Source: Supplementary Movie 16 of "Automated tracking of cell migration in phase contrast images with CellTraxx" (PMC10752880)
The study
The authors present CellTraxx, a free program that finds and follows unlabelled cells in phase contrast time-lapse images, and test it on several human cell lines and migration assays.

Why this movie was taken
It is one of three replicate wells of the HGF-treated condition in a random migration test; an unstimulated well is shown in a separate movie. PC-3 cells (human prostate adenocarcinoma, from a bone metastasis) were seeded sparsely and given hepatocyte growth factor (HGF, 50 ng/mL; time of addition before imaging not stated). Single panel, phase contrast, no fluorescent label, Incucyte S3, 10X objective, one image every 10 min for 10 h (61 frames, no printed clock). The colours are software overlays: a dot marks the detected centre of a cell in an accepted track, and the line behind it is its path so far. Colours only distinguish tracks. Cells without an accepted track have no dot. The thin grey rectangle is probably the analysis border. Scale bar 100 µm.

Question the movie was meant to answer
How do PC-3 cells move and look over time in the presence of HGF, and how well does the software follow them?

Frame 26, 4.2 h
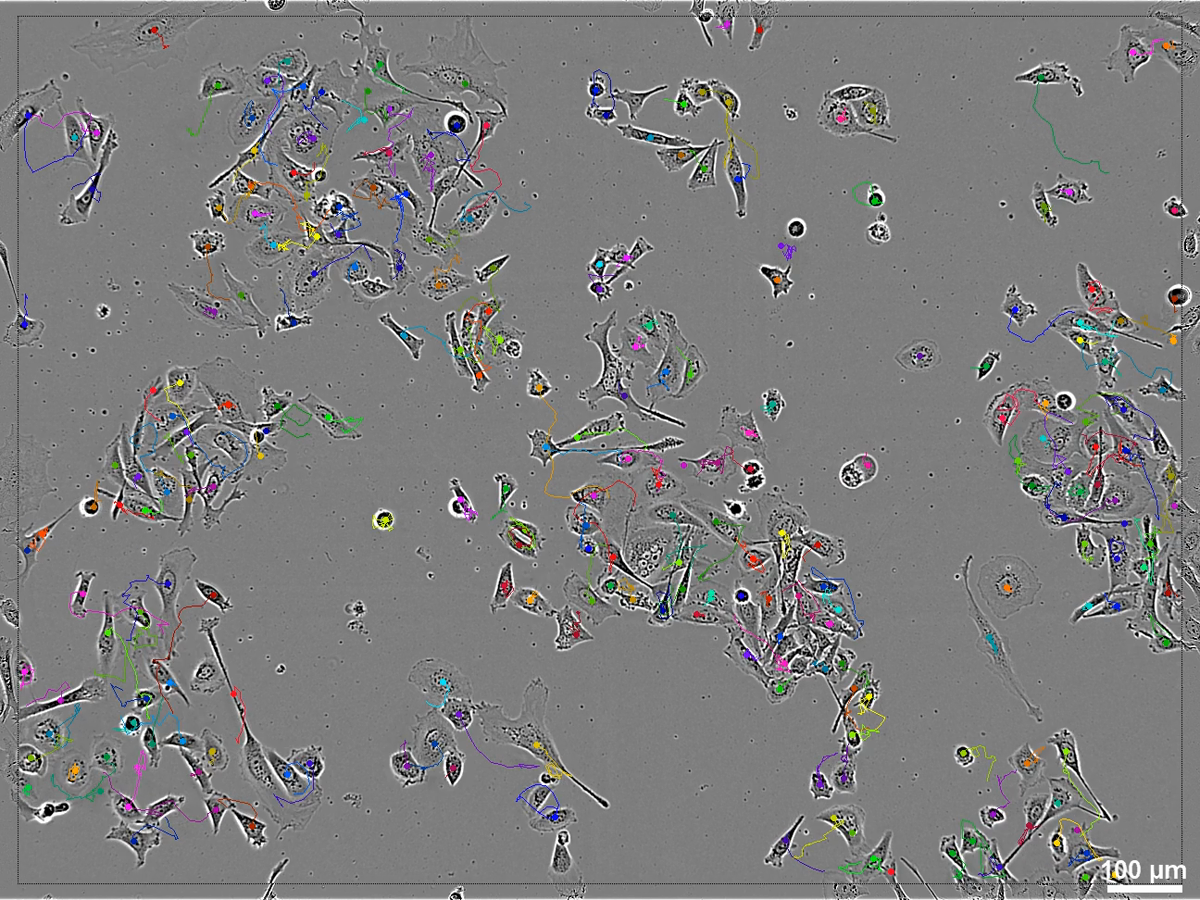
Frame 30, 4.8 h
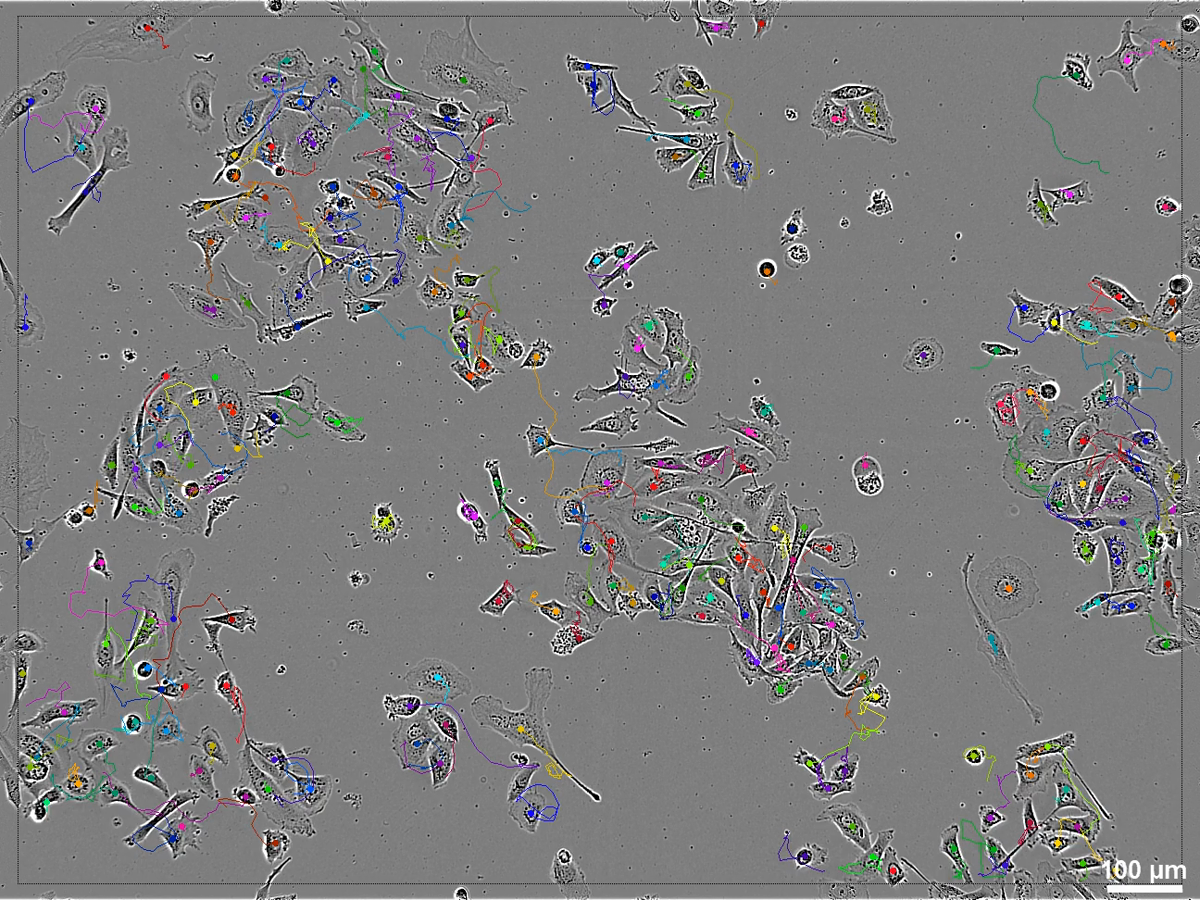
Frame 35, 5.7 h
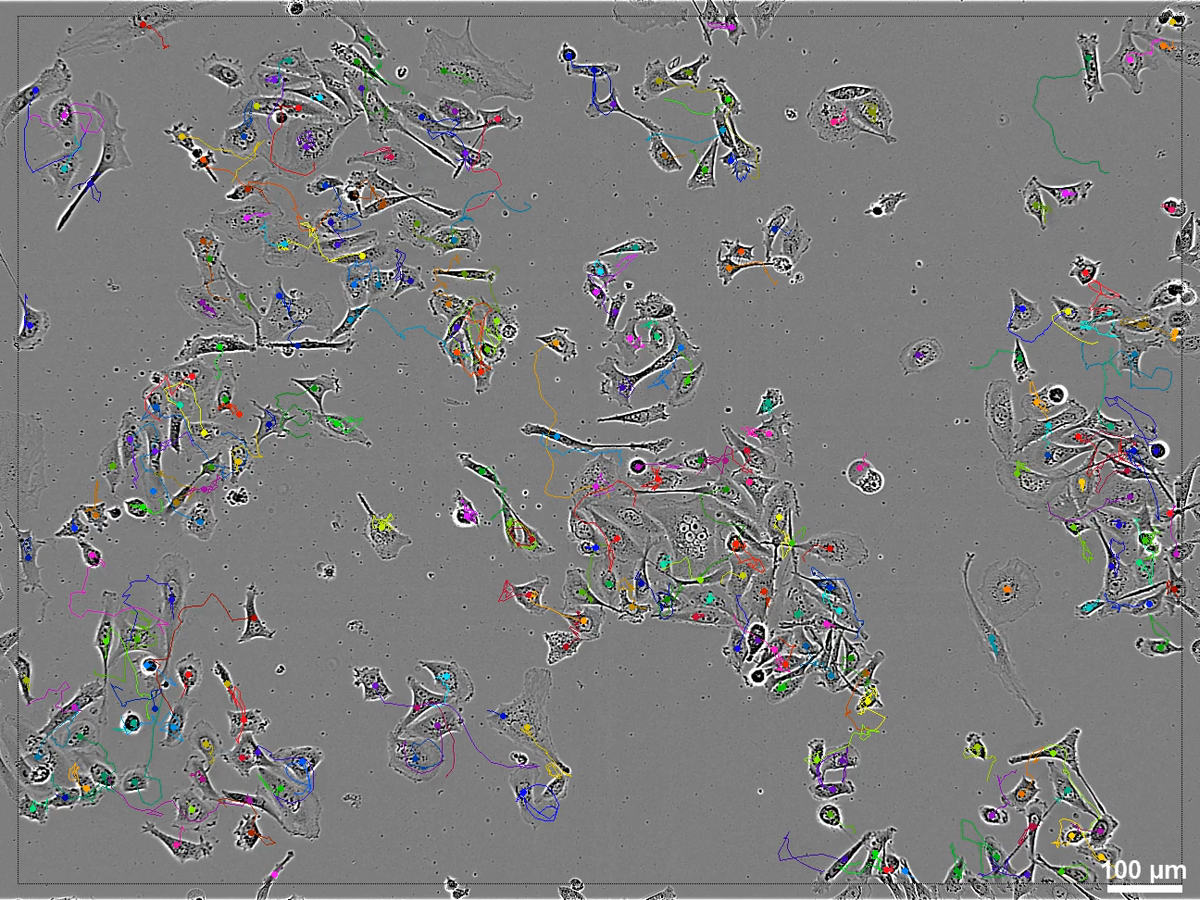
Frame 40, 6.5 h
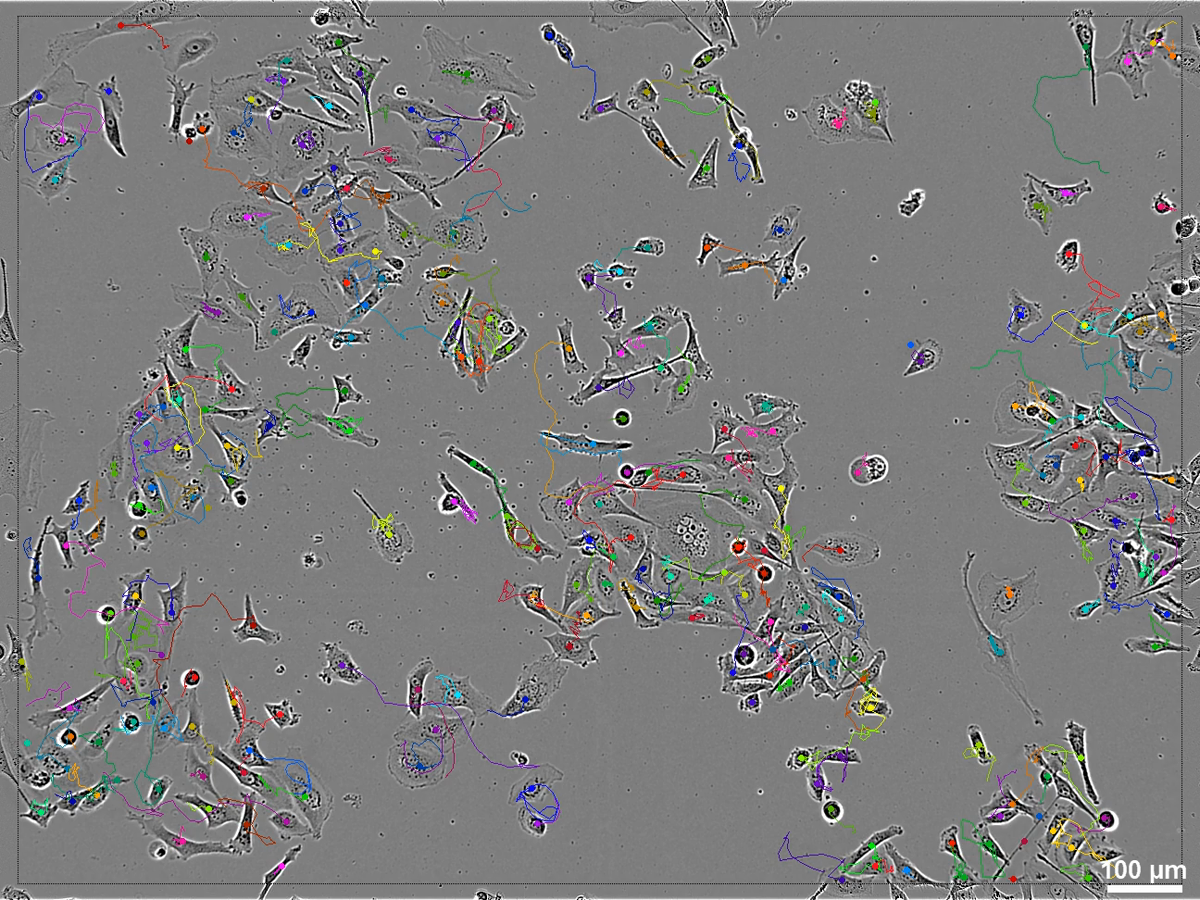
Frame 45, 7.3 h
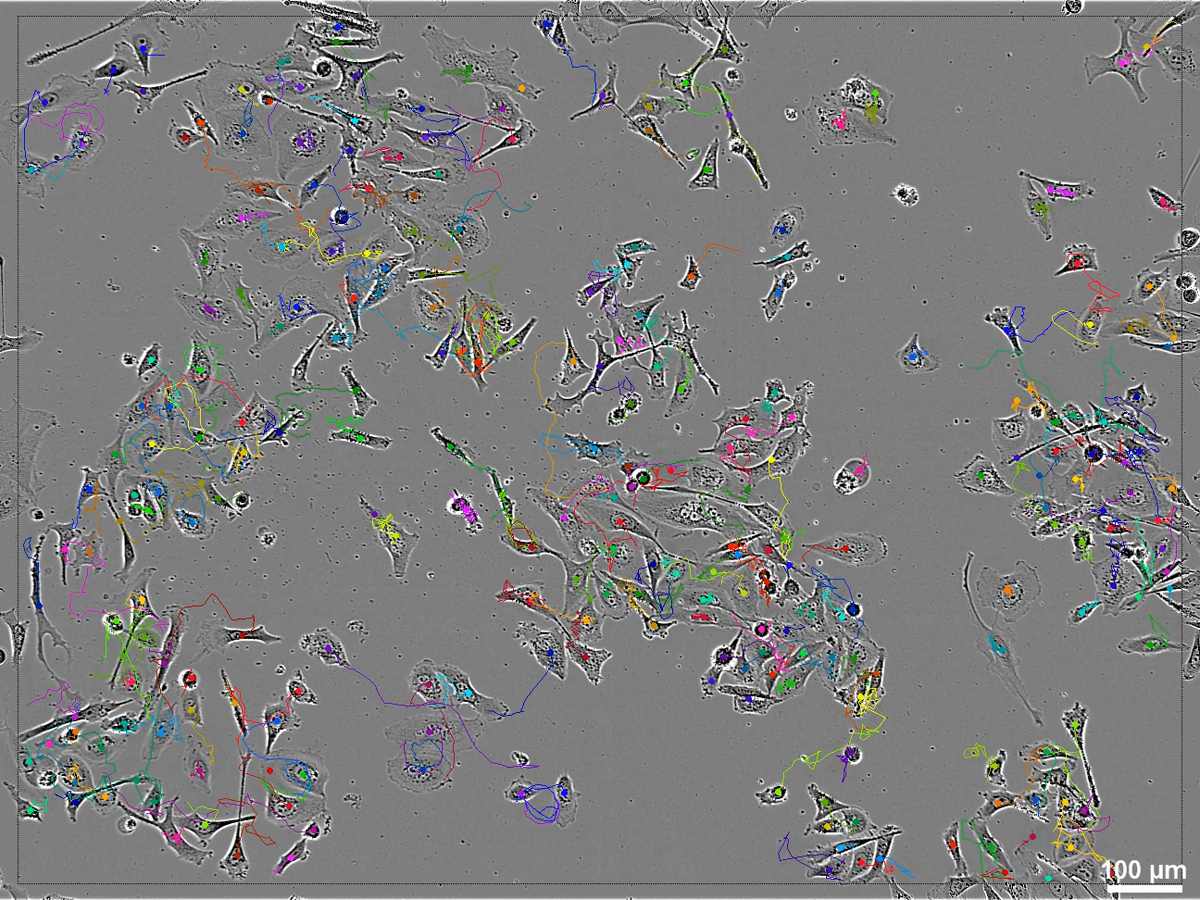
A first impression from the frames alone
A two-cell group rotates persistently on open substrate instead of dispersing. Frames: two small cells, probably sisters, circle a shared centre and leave a compact ring-shaped track. From 5.8 to 10.0 h they make about one and a half turns, each moving about 1 µm/min with almost no net travel. Established knowledge: epithelial doublets often rotate when confined on micropatterns, but free space is available here. Inference: mutual contact or a retained link may keep each cell's front turned along its partner. High motility would then coexist with a failure to scatter.

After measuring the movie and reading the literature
Two cancer cells circle each other for hours
On an open surface, two prostate cancer cells chase each other clockwise round the same small ring for two full turns in six hours; a pair in another movie of the same paper does likewise, and there one cell goes on circling after its partner has left.

What could not be tested comes first: these movies contain no perturbation of adhesion, MET or substrate, so the cause of the rotation is inference, and the automatic count is too unreliable to compare HGF with no HGF.

The pair itself is real. From 4.2 to 10.0 h two PC-3 cells below the central island move round one ring of about 29 µm radius, on opposite sides, with broad lamellae leading. The line joining them turns 716 degrees clockwise, with 34 of 35 ten-minute steps in the same direction. Each cell crawls at about 1.15 µm/min while the centre of the pair shifts only 19 µm. The bodies, not merely the dots, go round, with no swap, and the stage does not drift.

The interpretation needs trimming. 'Sisters' cannot be established: the blue cell rounds up next to a giant cell that divides into several, and the tracker changes body before frame 26. No tether is visible. A texture segmentation leaves gaps of 7-31 µm in 14 of 36 frames, though thin lamellae may escape it. They look more like two cells chasing each other than a bonded pair.

HGF is not required. In Movie 10, where HGF is not mentioned, a PC-3 pair turns 1096 degrees in frames 1-35. That makes two multi-turn pairs confirmed by eye, in two of five movies including this one. The matched unstimulated well, Movie 15, gave no full turn, but a detector that only partly finds the known pair makes that weak. A third viewed pair, in Movie 16, turned 286 degrees the other way and stopped, so neither persistence nor handedness is general.

Movie 10 also holds one partner-loss event. At frames 31-35 one cell is lost into a neighbouring group. The other rounds up, sits off the ring for some frames, then rejoins it: the fitted centre is unchanged to within 1 pixel, the direction is the same, and it covers another 600 degrees. The original partner was thus not needed to maintain this one orbit. A neighbour's tail touched on the laps, a deposited track or a locked bend in polarity could all explain it; none was tested.

The source paper measures speed and directness and, in the passages searched, does not mention rotation. Fig. 8, on this experiment, does not single it out, but Fig. 4e displays the Movie 10 rings. MDA-MB-231 doublets on open 2D substrate are already reported to rotate almost invariably (PMC8491951), and cell footprints that steer migration are known (PMC8257581). The finding is a further example, in a prostate line, of known behaviour that does not need confinement. Only the persistence after partner loss might be new, and it needs repetition.

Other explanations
(1) Software swap or jitter between still cells: excluded for frames 26-61, since the bodies themselves move round; about 0.01. (2) Stage drift: excluded. (3) Two independent meanders that look like an orbit: 34 of 35 same-sign steps and one shared ring argue against it; no null simulation was run; about 0.05. (4) Substrate memory, cells following a ring of matrix they laid down: fits the gaps and the lone Movie 10 cell; footprints on patterned surfaces are published. Untested here; about 0.3 as a contributor. (5) Intrinsic persistent turning of each cell: also fits the lone cell. Untested; about 0.3 as a contributor. Fixed handedness is unlikely, since the second Movie 16 pair turned the other way. (6) Midbody or tether between sisters: none visible at this resolution, but 10-min phase contrast cannot exclude one; separation varies 33-68 µm; about 0.05. (7) HGF-specific effect: not required, given the Movie 10 pair. A change in frequency with HGF is untested: 1 viewed multi-turn pair in Movie 16 against 0 confirmed in Movie 15 is too few; about 0.1.

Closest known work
Nearest, opened in passages: PMC8491951. MDA-MB-231 doublets on 2D substrate 'almost invariably' rotate, e.g. about 7 turns in 900 min with an abrupt reversal; formed by division or chance encounter; reproduced by a cellular Potts model with self-propulsion plus adhesion. Same: human cancer doublet, unconfined 2D surface, multi-turn rotation. Differs: breast line, faster (about 129 min per turn against about 175 min here), described as two contacting cells. Left as new: a prostate line, visible gaps, and one partner-loss event. PMC8257581 (opened in passages): cells leave footprints that attract them back to visited areas; bears on the memory rival, not on doublets. PMC9943890 (not opened; abstract opening only): rotation of freely expanding T84 colonies. PMC4824460 (not opened): cell ensembles on micropatterns. Searches for PC-3 pair rotation and for HGF pair rotation returned nothing on point.

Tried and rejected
Automatic pair-rotation counting over five movies to compare HGF with no HGF: rejected as a frequency measure, because the positive control failed at first and then passed only in part, and overlay lines create false dots in dense fields. Two runs of the revised detector returned no results. Sister lineage: tried in checks, unresolved. Need for HGF: rejected, since a PC-3 movie that does not mention HGF has a rotating pair. Fixed handedness: rejected, since the second Movie 16 pair turns anticlockwise. Continuous contact: not supported by the gap measurement.

